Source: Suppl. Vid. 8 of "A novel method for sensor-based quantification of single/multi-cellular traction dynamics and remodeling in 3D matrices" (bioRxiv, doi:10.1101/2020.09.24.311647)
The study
The authors build a microfabricated silicone (PDMS) sensor that holds a tiny 3D tissue of living cells in rat-tail collagen I between two grips, and use it to measure cell forces and tissue stiffness over time.

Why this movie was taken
It is one of the cancer-cell recordings, here with A549 human lung carcinoma cells alone in collagen, no drug treatment stated. Single-panel transmitted-light view (the paper describes its tissue images as phase contrast); no fluorescent marker. The printed labels name the fixed grip (left) and the sensing grip (right); the collagen and cells fill the space between. The sensing grip is attached to a soft spring, so its displacement along the left-right axis reports force; the gauges used for the readout lie away from this view. The clock runs from 02:00 to 25:15 hrs over 280 frames, matching the paper's 5 min interval. Scale bar 100 µm.

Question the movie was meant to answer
How do A549 cells behave in 3D collagen over about a day, in shape, position and relation to each other, and does the position of the sensing grip change?

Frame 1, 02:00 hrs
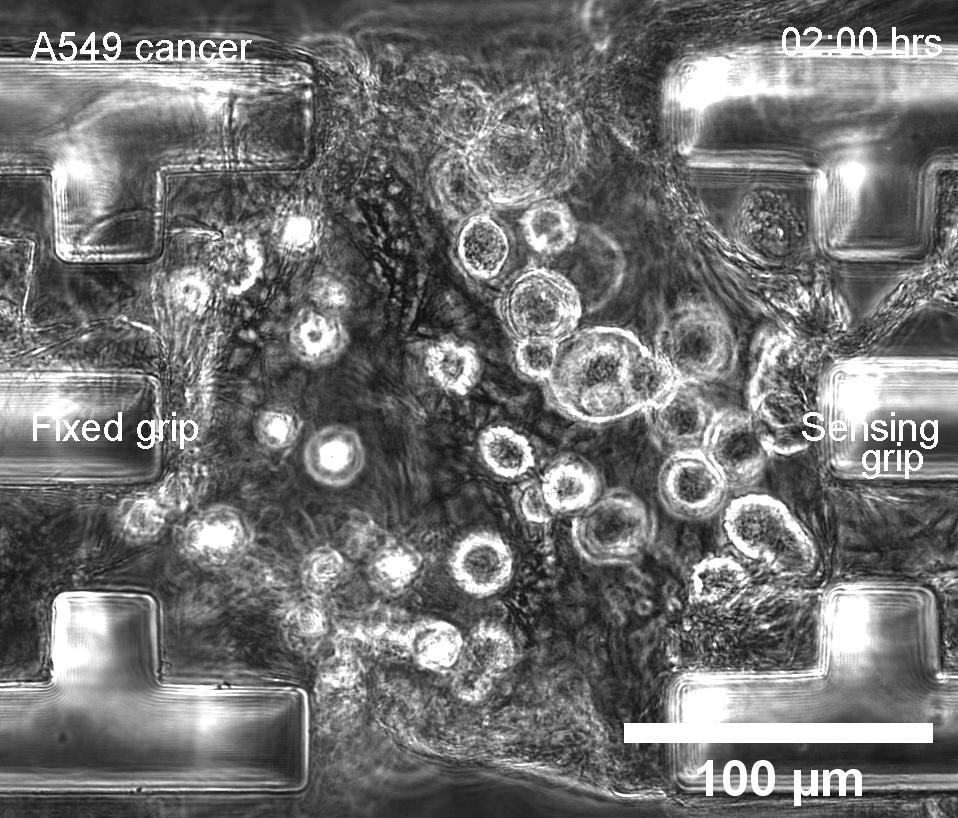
A549 lung carcinoma cells sit in a small bridge of type I collagen anchored to two silicone grips, so any pull they exert on the fibres can pass through the network to the spring-mounted sensing grip. In other 3D collagen studies, cells hold fibrils through integrins, mainly the β1 family, and actomyosin contraction tugs on them. Spreading, protrusion and matrix remodelling build up over hours, while A549 cells, which are epithelial in origin, can also adhere to one another through E-cadherin. The recording asks which of these behaviours dominates over a day, and whether their summed force moves the grip.

At 02:00 the cells are still in an early, weakly engaged state. Nearly all are rounded, mostly about 15–25 µm across, without clear long protrusions, as expected of cells recently suspended in gel. Bright or blurred cells lie at other depths, so some apparent contacts may be overlap. Many cells are single, but several touch toward the sensing side, where a larger rounded body about 35 µm wide encloses smaller profiles; it could be a tight cluster or a vacuolated or multinucleate cell. Collagen already forms strands around the grips, probably from gel setting and handling as much as from cell traction. One frame cannot reveal force; this grip position is the reference.

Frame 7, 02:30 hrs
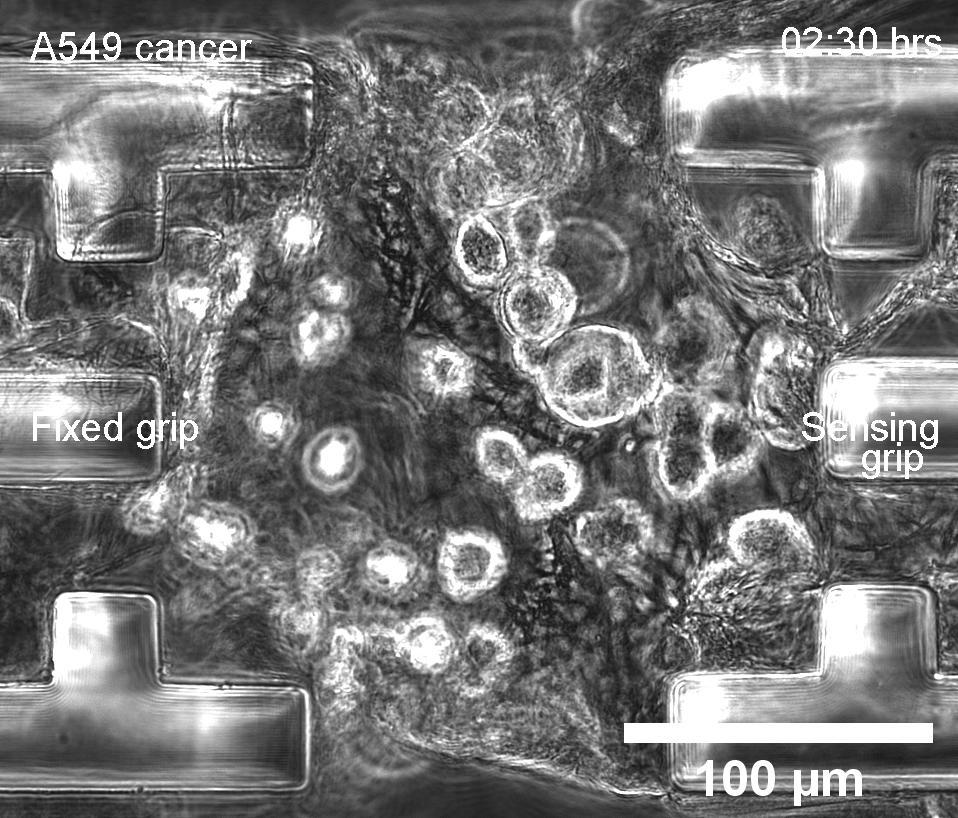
Neighbouring A549 cells are drawing together and tightening their contacts faster than they spread into the collagen. In the trio near the sensing side, the lower cell moves up against its neighbours. Their contacts flatten and the dividing outlines fade, leaving two cells as one peanut-shaped body. Near the centre, a small cell merges in outline with its neighbour, and a third cell closes the gap to them. The large body also rounds up over the half hour as its tapered end draws in, which makes a compacting cluster more likely, though not certain.

E-cadherin adhesion, with cortical actomyosin relaxing at contacts and staying tense on free surfaces, would produce this smoothing within minutes. Local fibre pulling could also bring the cells closer. A faded boundary does not show fusion, because cells may slip over one another in depth.

Most cells still lack long protrusions, and the sensing-grip edges show no consistent shift, so no net pull is evident yet.

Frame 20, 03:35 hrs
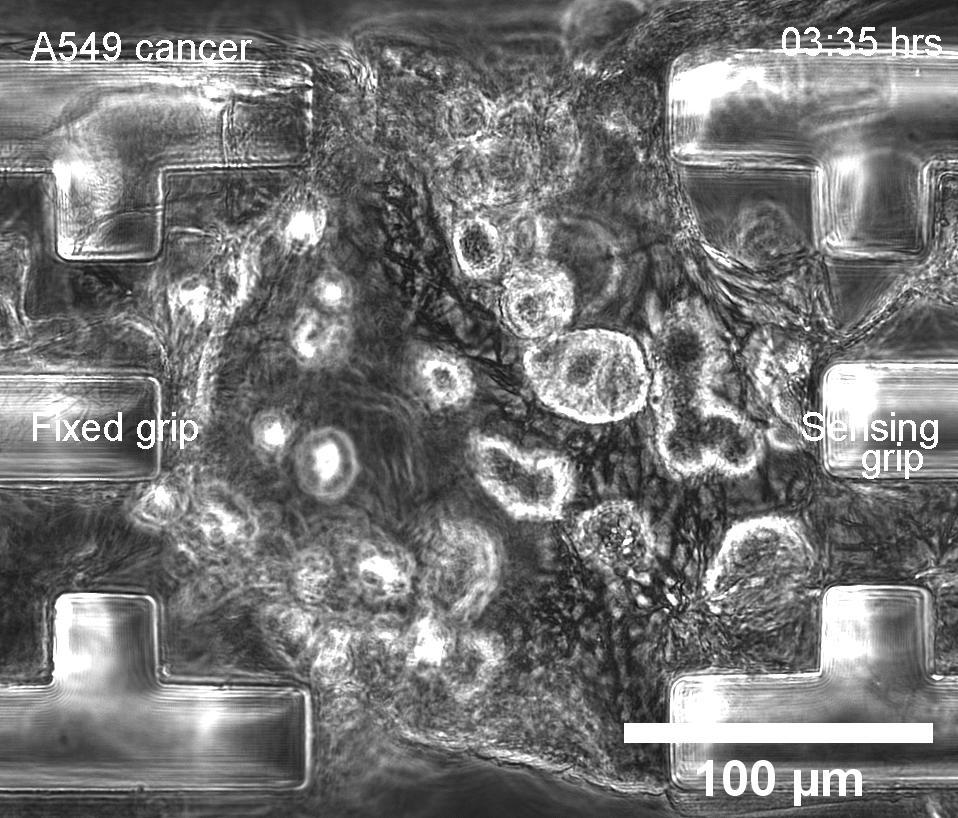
Cell-cell adhesion now dominates, and touching A549 cells are compacting into shared bodies. The central pair loses the notch between its cells mostly by about 03:00, then changes slowly as one elongated, bean-shaped body. Near the sensing side, the trio follows later: the line between the paired cells and their neighbour fades by about 03:20, and a blurred fourth cell beside the large body, still apart at 02:30, joins their far end by about 03:30. The four now share one lobed outline with separate dark centres, which favours a multicellular aggregate over fusion, although the fourth may lie partly at another depth. The small lobe on the large body's flank blends in, leaving an oval, so its earlier rounding was not a lasting trend. Growing cadherin contacts and cortical tension pulling along the free edge probably drive this smoothing, although cells sliding over one another could contribute.

The cell below the central pair turns granular with bright inclusions, from vacuolation, stress or early death; the frames cannot say which. Another single cell, on the pair's fixed-grip side, broadens and blurs, so it may be spreading or moving in depth. Few cells send long protrusions into the collagen, and the sensing grip shows no clear displacement, so this rearrangement has not produced a visible net pull.

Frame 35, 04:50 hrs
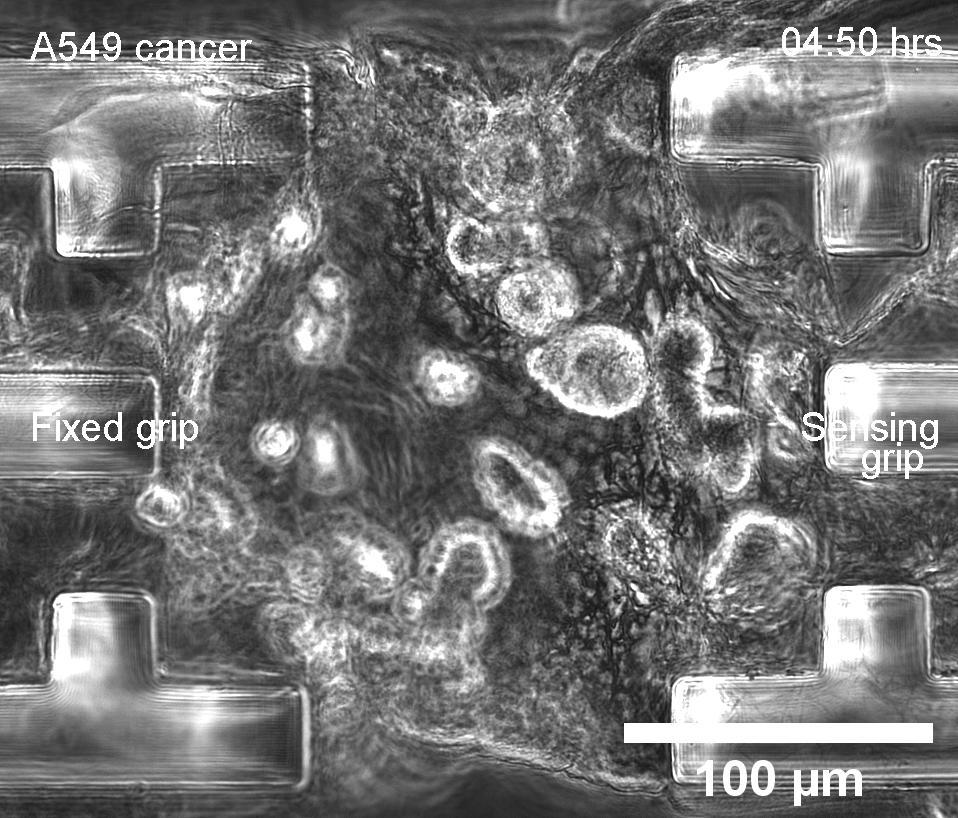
The touching A549 cells keep remodelling their contacts, but compaction is uneven. The central pair loses its remaining notch by about 04:10–04:25 and becomes a smooth oval, as expected if tension along the shared outer cortex straightens the free edge while adhesion holds the cells together. In the large body the inner dividing lines fade and one end draws out into a taper by 04:10, so that cluster is still rearranging. The four-cell group does not round up: the cell that joined last becomes a more distinct upper lobe above a narrow waist and a lower lobe shifts downward, while its inner edge loses its bright rim. Its cells are probably sliding or starting to spread along the collagen.

Above the large body, a small cell joins its neighbour as a two-lobed pair. The granular cell persists without breaking up, so death remains unproven.

The sensing grip shows no inward pull; slight edge changes on both grips accompany a focus shift, which also limits readings of blurred cells.

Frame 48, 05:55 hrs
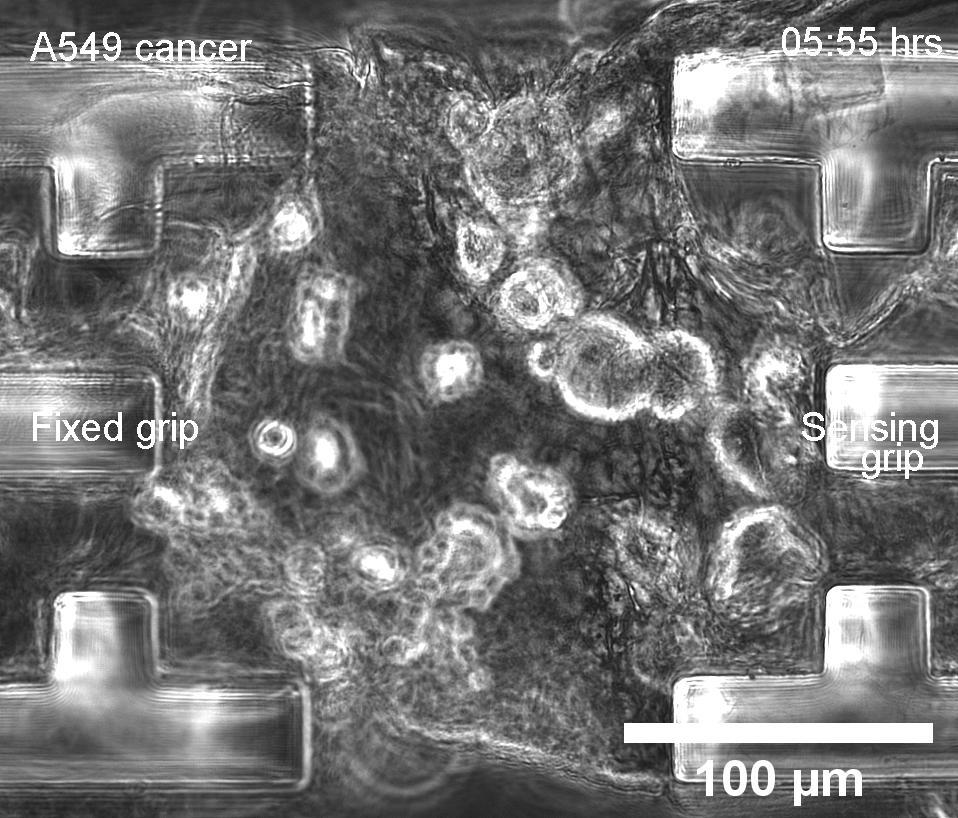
The A549 cells are exchanging partners: the four-cell group near the sensing side divides, and the cell that joined it last moves onto the large body. That upper lobe rounds up against the large body by about 05:10, and by 05:20 the two share a broad contact while a neck still ties the lobe to the rest. By 05:35 the neck is gone. The lobe has widened, so cell material from the waist probably retracted into it. New cadherin adhesion plus cortical tension would explain this. Separation favours the group having been an aggregate, not a fused cell, and its compaction was only temporary.

The detached lower part moves toward the sensing grip, flattens into a crescent, and by 05:45 extends a tapered tip, suggesting spreading on collagen. The central oval shortens and turns lumpy after 05:35, and a small knob forms on the large body's tapered end; blebbing or cell rearrangement could explain either.

The sensing grip sits about half a micron farther out, and the fixed grip's edges shift slightly the same way as focus settles, so there is no net pull.

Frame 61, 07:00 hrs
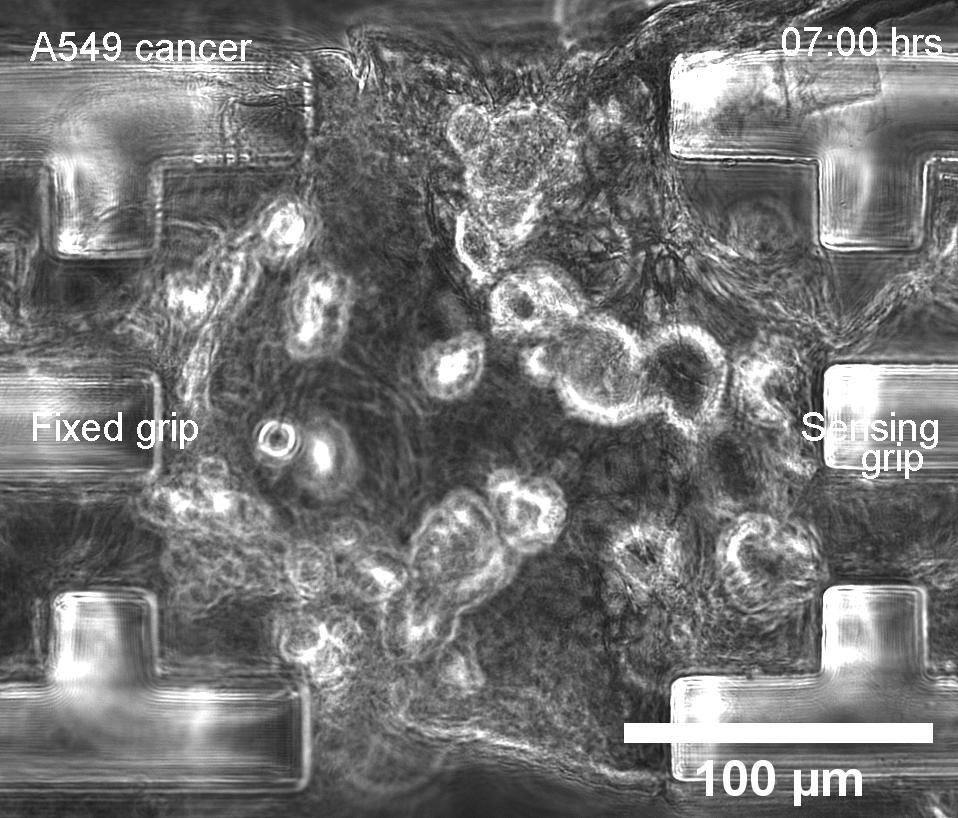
The A549 groups are linking into chains, while the lobe that joined the large body only partly integrates. Between about 05:55 and 06:30 their broad contact narrows and a notch returns. The lobe then keeps its own dark, rounded outline and draws out a tapered tip toward the sensing-side crescent cell. Its cortical tension is probably outcompeting adhesion at the contact, so the earlier merging was not stable compaction. On the large body's other flank, the neighbouring two-lobed pair leans in and touches by about 06:30.

On the fixed-grip side of the central oval, the cell that broadened earlier, now edged with small blebs, stretches away by 06:15, pinches and partly draws back by 06:20, then meets the oval by 06:30, leaving a dividing line. Blebbing with cortical contraction would explain such quick reshaping. The granular cell on the oval's other side stays in place as a compact, textured body, so its viability is still open. The crescent cell rounds, elongates, then fades, through flattening or movement in depth.

The sensing grip sits roughly 1 µm nearer the fixed grip, whose edges barely shift. This could be an early net pull, but it is close to the earlier drift.

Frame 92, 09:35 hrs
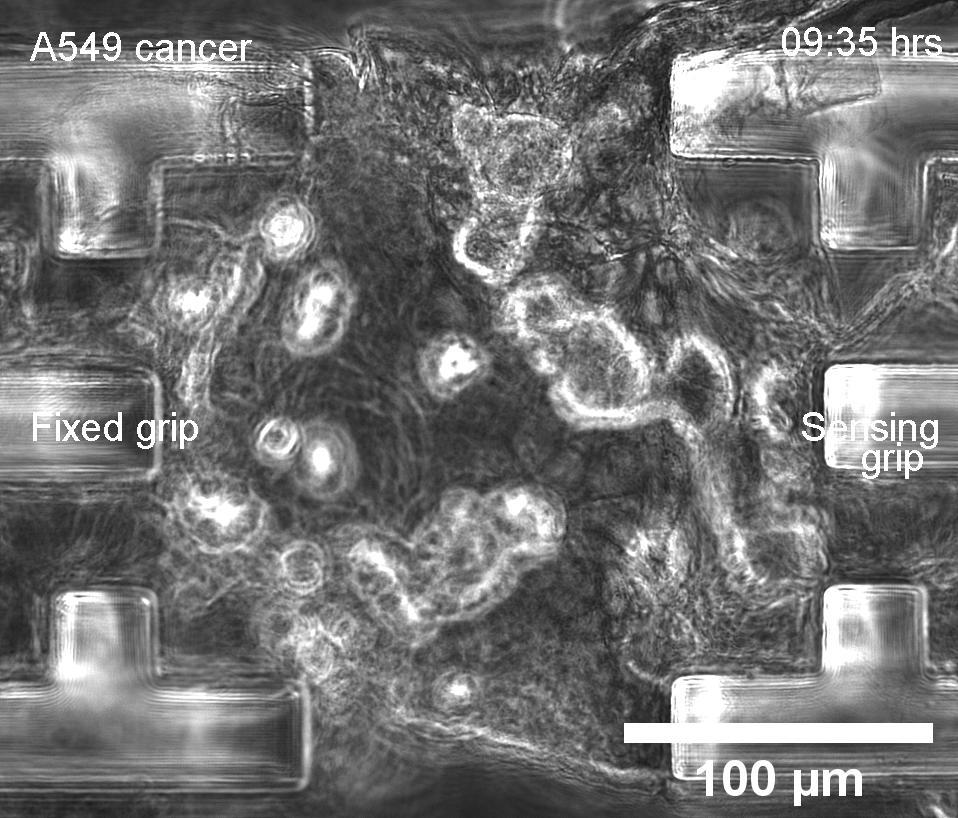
The A549 groups are now linking over a distance as well as by direct contact. The dark-centred lobe beside the large body connects with the rounded cell below it, nearer the sensing side. A faint streak crosses their gap by 07:25–07:50, and by 09:10 it is a bright-edged strand about 50 µm long. That cell then loses its round outline and turns angular. Traction probably aligned collagen between them and cell material spread along it, but a fibre bundle or an out-of-focus cell could contribute.

Elsewhere, the two-lobed pair settles onto the large body under a nearly shared outline, while its contact with the group above opens into a narrow gap after 08:20. In the central group, the cleft with the sensing-side cell closes by 07:50; the smooth elongated body becomes lumpy again by 09:35, so compaction remains reversible.

Most isolated cells near the fixed grip stay round. The sensing grip shows no further inward shift, so the earlier hint of net pull is not strengthened; local forces may be too weak or poorly aligned.

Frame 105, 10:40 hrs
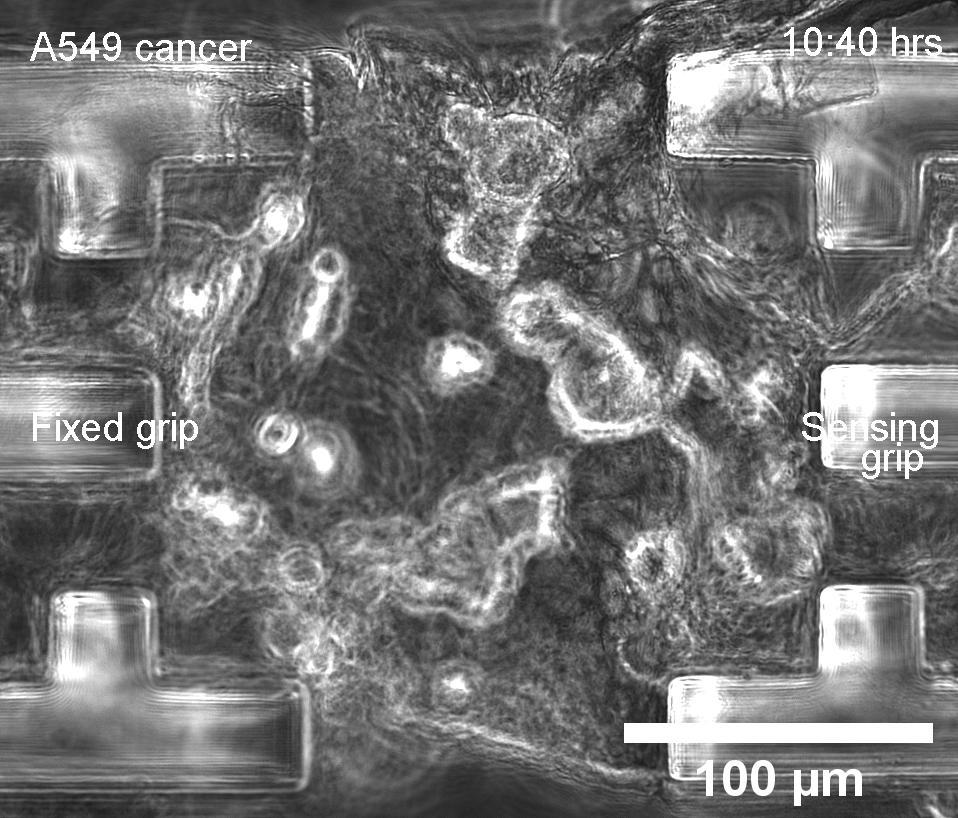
The A549 groups are moving from rounding up toward spreading and pulling on their surroundings. In the central group, the rounded end nearest the large body flattens by 09:45, gains square corners by 09:55, then draws one corner into a tip pointing toward the large body by 10:10–10:20. Straight edges between corners suggest tension between adhesion points on collagen, probably through integrins and actomyosin.

The settled two-lobed pair smooths further into the large body. The linking strand persists beside that body but thins and fades farther out, while the cell at its far end regains a rounder outline, so the link is weakening. The dark-centred lobe shrinks to a narrow arch; retraction, or movement in depth, could explain this.

Near the fixed grip, one round cell elongates and shows a thin process, and its neighbour narrows with a small round bleb or cell at its end.

The sensing grip sits about 1 µm farther inward while the fixed grip barely moves, which strengthens the case for a small net pull.

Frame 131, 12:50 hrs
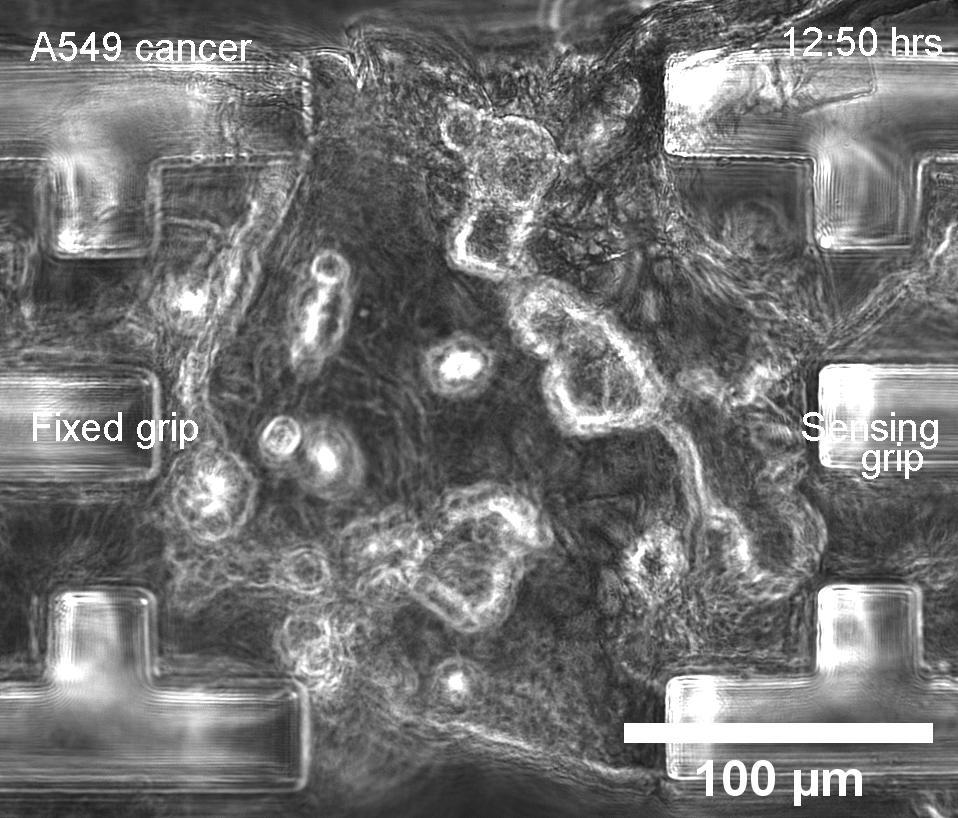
The A549 cells are spreading along collagen and remaking their long-range links, while individual protrusions come and go. The strand from the large body widens toward the angular cell at 11:00, fades by 11:25, and is a short, blunt process by 11:45–12:05. It reaches out again after 12:30 and by 12:50 is a thin, bright-edged bridge, so the weakening noted earlier did not last. This cycle fits a cell process extending and retracting along a fibre track under actomyosin tension, though depth changes could add to the fading. The dark-centred lobe's arch is lost by about 11:25, through retraction or moving out of focus.

The central group's pointed corner becomes a blunt hook by 11:25, so that adhesion probably released; a smaller tip later points toward the sensing side. Near the fixed grip, a round cell flattens into the strand along the grip edge by 12:30, while an irregular cell below rounds up.

The sensing grip sits perhaps half a micron farther inward, consistent with slight net pull but close to measurement error.

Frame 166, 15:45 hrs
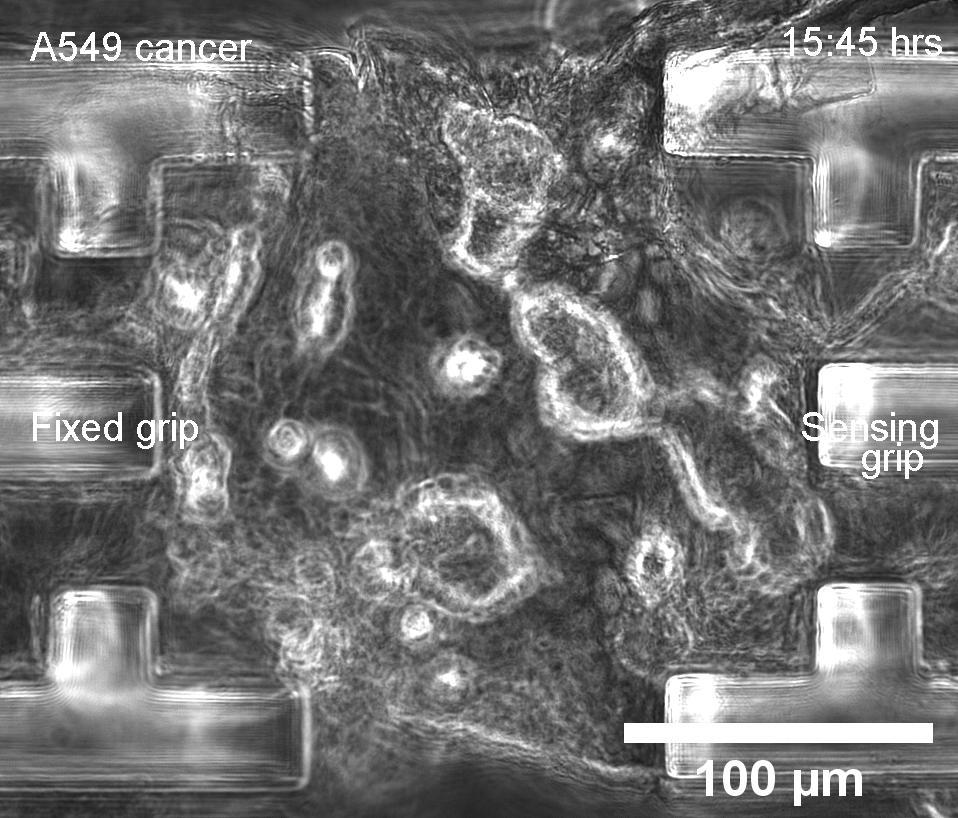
The A549 groups are becoming rounder while their long processes keep probing the collagen. The central group loses its notch and hook-like lobe between about 13:50 and 14:20 and broadens into a disc roughly 40 µm across, with a short tip toward the sensing side. Cells sliding together under a shared tense cortex, plus some flattening on collagen, would explain this. A small round body appears beside it by 14:45; it may be a shed cell or one moving into focus.

The large body extends a second process toward the sensing grip by 13:50, which fades after 14:45. Its longer bridge fades at the far end, then is thick and sharply edged by 15:45, supporting repeated extension and retraction, though depth still matters.

Near the fixed grip, the strand's upper end withdraws after about 14:45, and the granular round cell below narrows late, probably as adhesions release. Nearby round cells shift only 1–2 µm toward the centre, perhaps carried by collagen. Relative to the fixed grip, the sensing grip holds nearly still until about 15:15, easing outward about 0.2 µm while the bridge is faint, then moves inward about 0.5 µm by 15:45 as the bridge sharpens. This match in time suggests, but does not show, that the bridge carries load.

